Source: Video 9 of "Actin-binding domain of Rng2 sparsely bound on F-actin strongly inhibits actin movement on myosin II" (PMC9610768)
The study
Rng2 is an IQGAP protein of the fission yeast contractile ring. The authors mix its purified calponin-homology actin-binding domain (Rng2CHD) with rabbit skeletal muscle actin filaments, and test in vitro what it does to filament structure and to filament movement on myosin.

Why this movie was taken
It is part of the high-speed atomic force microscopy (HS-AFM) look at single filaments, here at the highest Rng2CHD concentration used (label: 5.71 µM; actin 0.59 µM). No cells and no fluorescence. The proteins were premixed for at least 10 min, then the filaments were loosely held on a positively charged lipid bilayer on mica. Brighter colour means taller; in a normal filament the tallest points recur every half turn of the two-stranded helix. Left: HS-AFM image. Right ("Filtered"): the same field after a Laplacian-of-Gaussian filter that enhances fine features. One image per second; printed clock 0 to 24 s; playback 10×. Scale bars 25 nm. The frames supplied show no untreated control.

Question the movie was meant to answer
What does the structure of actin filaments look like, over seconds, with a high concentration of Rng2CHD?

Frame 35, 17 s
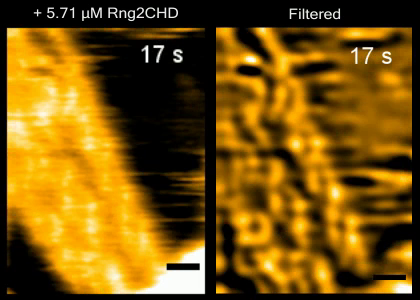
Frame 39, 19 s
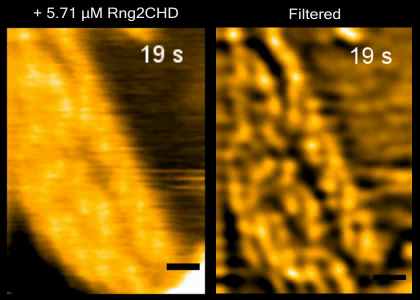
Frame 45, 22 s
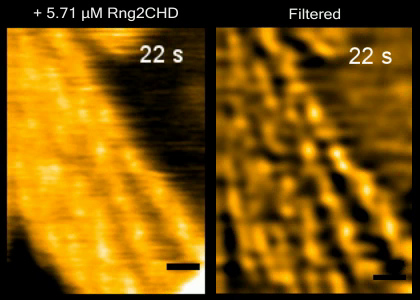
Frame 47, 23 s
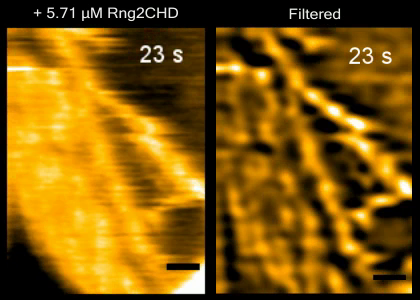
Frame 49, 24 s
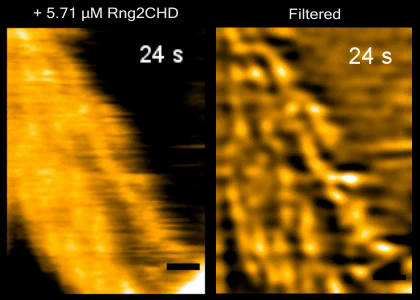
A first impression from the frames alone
Sharp hinge: the peeled filament bends more abruptly than native actin should by thermal motion alone. Seen: at 23 s the arm leaves the edge at about 25-30° to the neighbouring row, and the turn from the row above the junction takes place within a few tens of nm. At 24 s the outer row again changes course over a short distance. Known: native actin has a persistence length of about 10 µm. In a simple elastic estimate, bending it 25-30° (0.44-0.52 rad) over 50 nm costs about 20-27 kT, and more over a shorter length. Inference: the thermal swing offered in the notes is a poor sole cause if this is one continuous native filament. The arm could be locally softened by bound Rng2CHD or strand damage, it could be pushed by the tip, or it could be a separate filament whose end pivots at the junction without bending. Outward motion during the scan may exaggerate the angle.

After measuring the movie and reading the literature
Peeling actin strand's sharp hinge is not proven
A strand really does swing off the edge of an actin sheet near the end of this movie, but its sharp bend is measurable in only one image, drawn line by line while the strand was moving, so it cannot show whether the protein softened the actin.

What would prove the hinge is missing. It needs the same sharp turn in several images, a scan-time-corrected outline, untreated rafts with free edges and different tip forces. We have one arm in one movie, and a sharp turn measurable in one of four images; the other tests cannot be run on these files.

The event is real. Between 21 and 23 s a strand leaves the free edge of the actin raft, and by 24 s the edge is a jittery comb. At 23 s the arm lies about 21 degrees off its neighbour as a whole, with a steeper upper part (30-34) and a lower part at 22-26. The first reader's 25-30 degrees is a fair apparent angle.

It is less safe as the shape of one filament. The upper and lower parts miss each other by 11-17 nm in three tracings, and lower down the ridge runs back about 38 nm within about 13 scan lines. From 22 to 23 s the displacement climbs to row 125 and then stays near 20-33 nm, more like sideways movement than a swing about the junction. I think the strand was moving, perhaps broken, while the tip drew it.

Several results go against that. The fit advantage over a pivot is modest. The same tracer makes steps of up to 14 pixels in dense raft rows with no arm. A steady speed near 109 nm/s would be needed to fake the whole angle, while the measured mean is 20-33 nm/s. Some divergence already exists at 22 s. I put motion as the main explanation at about 55 per cent.

The elastic sum is correct: 34 degrees over 50 nm costs native actin about 35 kT. It excludes plain thermal bending only for one continuous, stationary, two-stranded filament, which is not shown.

The authors already show these frames in Fig S5 and call the arm a single protofilament, afloat and then fragmented. Such a strand should be softer (inference). After it leaves, the remaining row dims slightly in six of six bands but does not halve, so one strand or a whole filament both stay possible.

Softening by this domain is known: EM kinks in the same paper, and a strongly reduced persistence length in Palani et al.. Video 8 shows no similar hinge by eye, nor do Figs 4 and S6, a weak test.

Verdict: a real release event, already published; the hinge angle adds no secure evidence of softening.

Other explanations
1) Local softening or kink by Rng2CHD as the main cause of the angle (about 20 %). For: kinks and discontinuities by EM with Rng2CHD, not in control; Palani et al. state persistence length falls far below 10 um; measured mean motion is too slow to explain the whole angle. Against: 1 event, 1 image, stepped trace. To cost 3 kT, 34 deg over 50 nm needs Lp about 850 nm.
2) Thermal bending of one intact native filament alone: under 5 %, if the outline is a snapshot.
3) Tip push on an intact filament (about 20 %): untested. HS-AFM tips can disrupt streptavidin-biotin.
SEPARATE QUESTION, what the arm is (compatible with any of the above):
4) Single protofilament, the authors' reading (about 45 %). A single strand should be softer, so the native kT figure would not apply (inference). For: after the arm leaves, the remaining row dims relative to the raft in 6 of 6 bands from 21 to 22 s, by 1-18 %; separation is also inferred from EM. Against: no halving of brightness, and the arm is about as bright as the raft where it is clear; colour is only a proxy for height and the arm may float. One reviewer doubted untwisting and another asked for proof against an image-processing artefact.
5) Whole edge filament, or a separate filament or its end (about 45 %). For: no halving; visible rows are about 36 nm apart in this movie against about 12 nm between control filaments, so a row may hide more than one filament. Against: the 6 of 6 dimming; no filament end resolved; the arm leaves the field.

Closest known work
PMC9610768 (source, opened), nearest for the event: same arm shown as a separated, fragmenting protofilament, plus EM kinks. Left over: only the apparent angle and its elastic reading.
PMC8315802 (Palani 2021, opened), nearest for softening: the same domain bends membrane-bound actin (mean 1.7 per um; contracting rings to 6.3 per um without evident breakage), persistence length stated far below 10 um, kinks from Rng2(1-189) in solution cited. Differs: fluorescence, membrane-tethered protein, radii far larger than tens of nm.
PMC9646526 (opened): bent native F-actin by cryo-EM; bent class from 2.5 per um.
PMC4337605 (opened): cofilin on actin by HS-AFM, severing; no matching hinge in the passages read.
PMC7496922 (opened): tip disrupts biotin-streptavidin; different molecules.
PMC10111394: search opening only.

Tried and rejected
Minimum-cost pixel traces and their curvature energies: pixel steps and beading inflate curvature. First edge detector jumped into dark gaps; replaced. First row-by-row displacement may have mixed ridges at 22 s; replaced by a path tracer run on both panels, which kept the plateau but showed its advantage over a pivot is modest. My earlier statement that the remaining row does not dim came from one band; six bands show a small dimming each time, so I withdrew it. Scan direction from drift between frames: not reliable. Integrated brightness: not used, as the colour scale shifts and tip broadening adds area. Row spacing in the 85 % panel: no clean value.

